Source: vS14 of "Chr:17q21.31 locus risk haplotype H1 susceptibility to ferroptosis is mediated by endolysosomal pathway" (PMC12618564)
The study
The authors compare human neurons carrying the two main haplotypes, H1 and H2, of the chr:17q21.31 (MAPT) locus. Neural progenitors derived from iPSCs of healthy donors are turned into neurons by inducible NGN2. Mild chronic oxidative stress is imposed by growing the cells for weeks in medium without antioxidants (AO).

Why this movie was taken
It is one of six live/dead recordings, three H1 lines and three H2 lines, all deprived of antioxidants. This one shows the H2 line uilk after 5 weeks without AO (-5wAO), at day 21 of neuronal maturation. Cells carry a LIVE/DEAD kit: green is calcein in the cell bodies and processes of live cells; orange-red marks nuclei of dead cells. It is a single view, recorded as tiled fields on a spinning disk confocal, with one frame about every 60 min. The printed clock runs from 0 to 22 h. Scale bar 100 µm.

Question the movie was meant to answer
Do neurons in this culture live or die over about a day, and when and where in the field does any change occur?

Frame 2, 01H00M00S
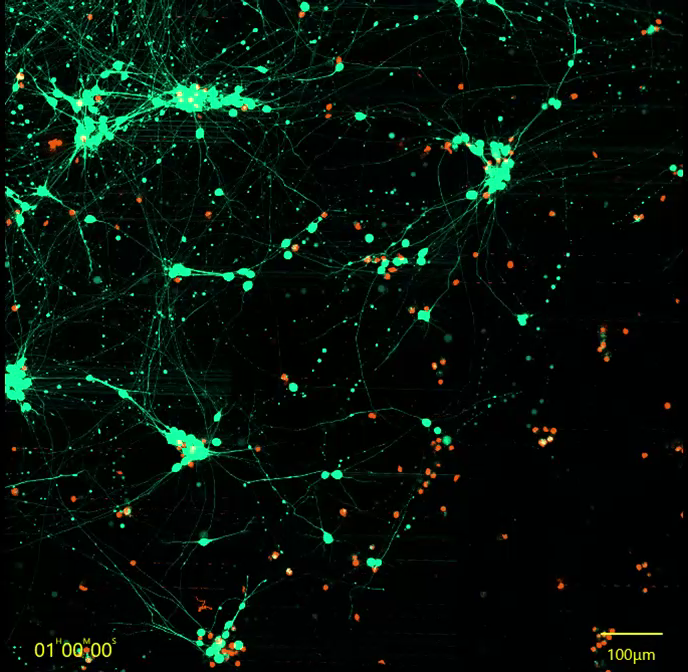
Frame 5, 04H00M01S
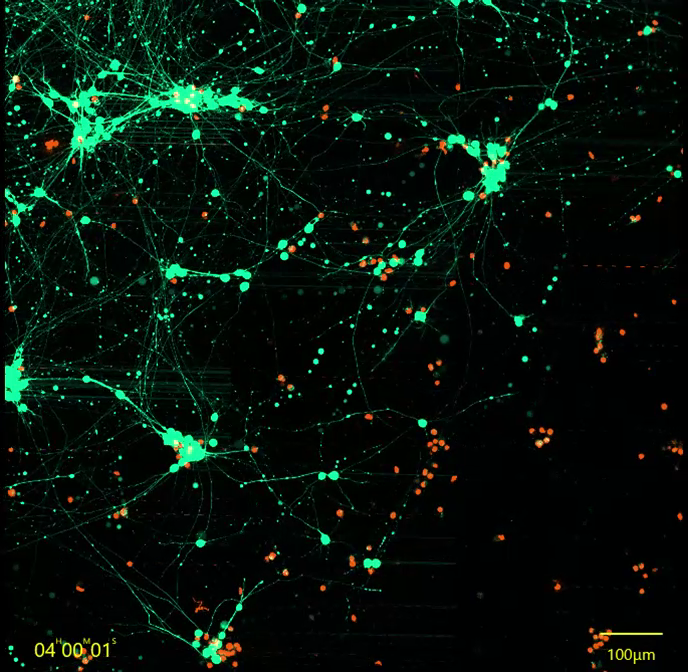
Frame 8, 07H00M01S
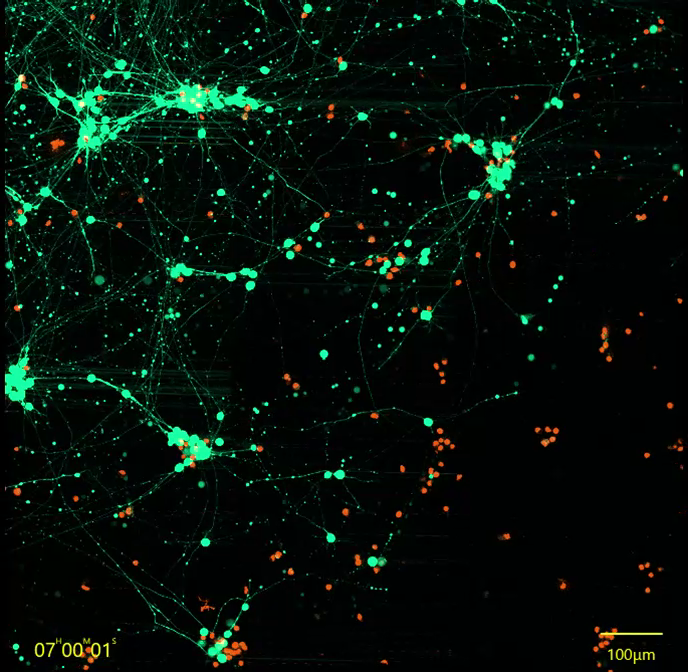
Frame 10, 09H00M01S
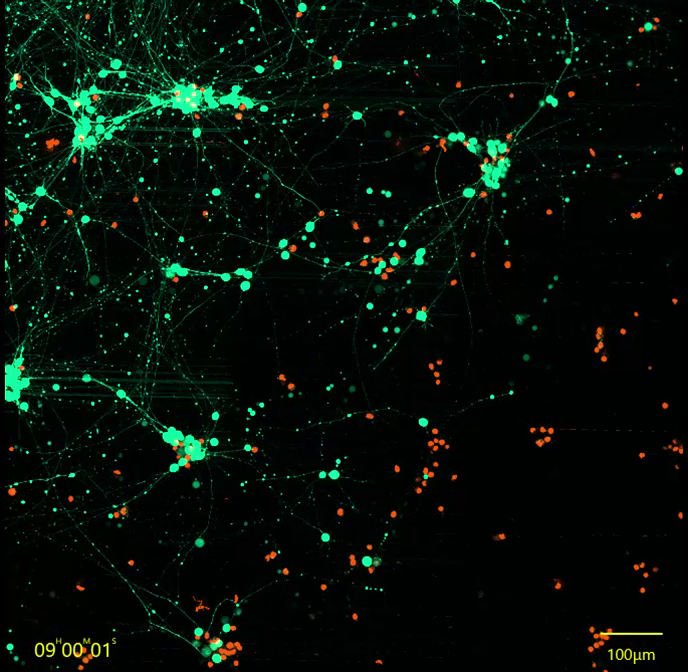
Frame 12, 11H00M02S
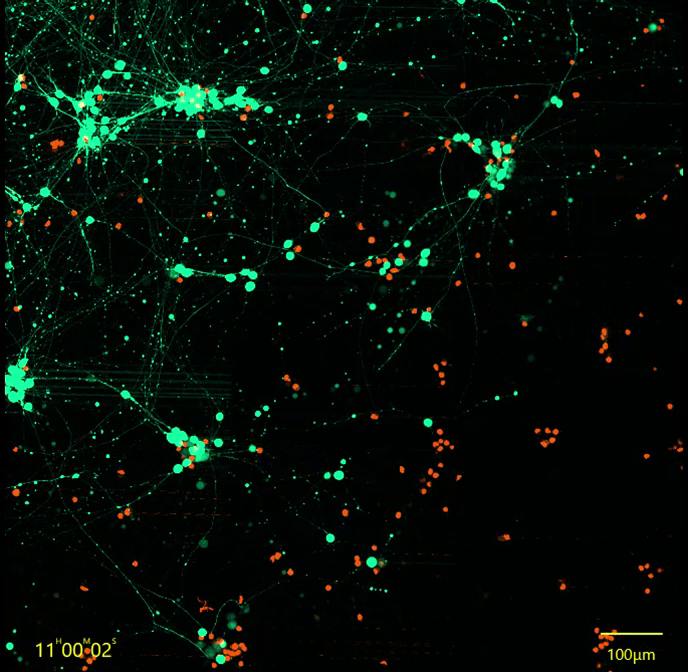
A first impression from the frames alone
A terminal swelling seems to enlarge and gain calcein, then empties while the process behind it stays filled. Seen: a small dim body at the process tip becomes rounder, larger and brighter up to about 6-7 h. It then fades to a trace by 10-11 h without a dead-dye nucleus, while the process that ends there keeps calcein to the end of the movie. Known: injured axons form sealed spheroids that can later rupture. Inference: this may be an anucleate terminal bulb that inflates and fails locally while the shaft reseals or is partitioned from it, so membrane failure would not have to spread through one neurite. Alternatives: the body is a separate dying soma in another focal plane, or it only touches the process.

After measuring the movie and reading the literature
Round swelling by nerve fibre leaks its dye
In stressed human neurons, one round body beside the tip of a nerve fibre swells for hours and then slowly loses its live-cell dye while the fibre beside it stays lit; this resembles the known fate of swellings on damaged axons, but whether body and fibre were joined was not shown.

What is not shown comes first. The striking part of the first reader's idea is that one bulb fails while the shaft behind it reseals. That needs proof that bulb and shaft were one compartment. There is none: a dark gap separates them, a second thin fibre runs under the body, and brightness profiles across the gap are inconclusive. No z-stack, membrane label, nuclear stain or photobleaching exists.

The observation itself is sound, for one body. It brightens about 3.5-fold in frames 1-4 and widens from about 11 to 15 µm. It dims first while still swelling, as dilution would give, then loses most of its dye at constant size over about five hours. The process beside it rose only 1.6-fold and kept 76% of its signal over frames 6-12, when the body kept 22%. Its later decline matches other fibres, so focus and bleaching are not the cause.

No dead-cell dye appears in the next 11 hours. This favours a body without a nucleus but does not prove it. In this movie 9 of 16 large bodies bright from the start also fade without red. Dim-start bodies never turned red here (0 of 19 against 7 of 16, p=0.0017), but only one of the 19, the focal body, is soma-sized, so the comparison is not matched for size. In the other four movies it is not significant (1 of 36 against 15 of 116, p=0.12). I put a neurite swelling at about 0.7 and a dying soma at 0.25.

Growth followed by fading is common in the H2 movies: 17 of 19 bodies here, 3 of 4 in vS12 and 17 of 18 in vS13. In the H1 movies only 3 of 11 grew, and several detections there are moving cell bodies. In vS12 one sphere forms at a fibre end. Day and line differ too, so no haplotype claim follows.

The source paper describes blebs that enlarge before death and shows calcein spheres ringed by tubulin. It uses this movie for wave-like death; the image of Fig. S1M could not be opened. I did not find the leak stage in what I read. Elsewhere it is established. Swollen axons hold GFP, then burst and lose it (PMC8612704), spheroids on cut axons grow and rupture (PMC7508847), and in culture 95% vanish uniformly (PMC11581001). What remains is a larger, slower example in chronically stressed human neurons.

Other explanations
(a) The spheroid belongs to the thin fibre beneath, or is a detached piece, and only lies next to the thick shaft: about half of the 0.7. For: the gap and the second fibre. Then the surviving shaft says nothing about partition. (b) A small dying soma whose nucleus does not stain visibly: 0.25. For: 15 µm size, and 9 of 16 large bodies fade without red in this movie. Against: dim at the start, round throughout, no red for 11 h. (c) Focus, loading or bleaching artefact: 0.03. Slow calcein loading may add to the early rise (shaft 1.6x) but not to the swelling or unshared fade. (d) Floating debris: 0.02; it stays within about 1 px.

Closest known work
Nearest: PMC8612704 (opened by passages). Axotomised mouse DRG axon swellings keep GFP and exclude dextran, then are interpreted to burst, losing GFP and admitting dextran. Same: swell, hold, lose the soluble marker. Differs: axotomy, mouse, dextran rather than a nuclear dye. PMC7508847 (opened by passages): spheroids on injured sympathetic axons, cut from their cell bodies, grow and rupture; faster (about 1 h) and smaller. PMC11581001 (opened by passages): 95% of spheroids in vitro disappear uniformly. PMC10657445 (listing only): NINJ1 and swelling in regulated necrosis. Yong 2019 PMC6880466: not readable. Left as new: only the setting (human NGN2 neurons, chronic antioxidant loss), the larger size and hours-long course.

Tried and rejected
Focus, bleaching and scaling: rejected by shaft and fibre controls. A one-frame burst: rejected, the loss takes about 5 h. Lack of red as proof of no nucleus: rejected (9 of 16 large bodies here also lack it), and the group contrast fails size-matching. Repeat in both haplotypes: narrowed, since radius growth holds in only 3 of 11 bodies in the H1 movies. Gap profile: inconclusive on continuity. Caveat: bodies were measured at fixed positions, so moving cells can hide or add red.

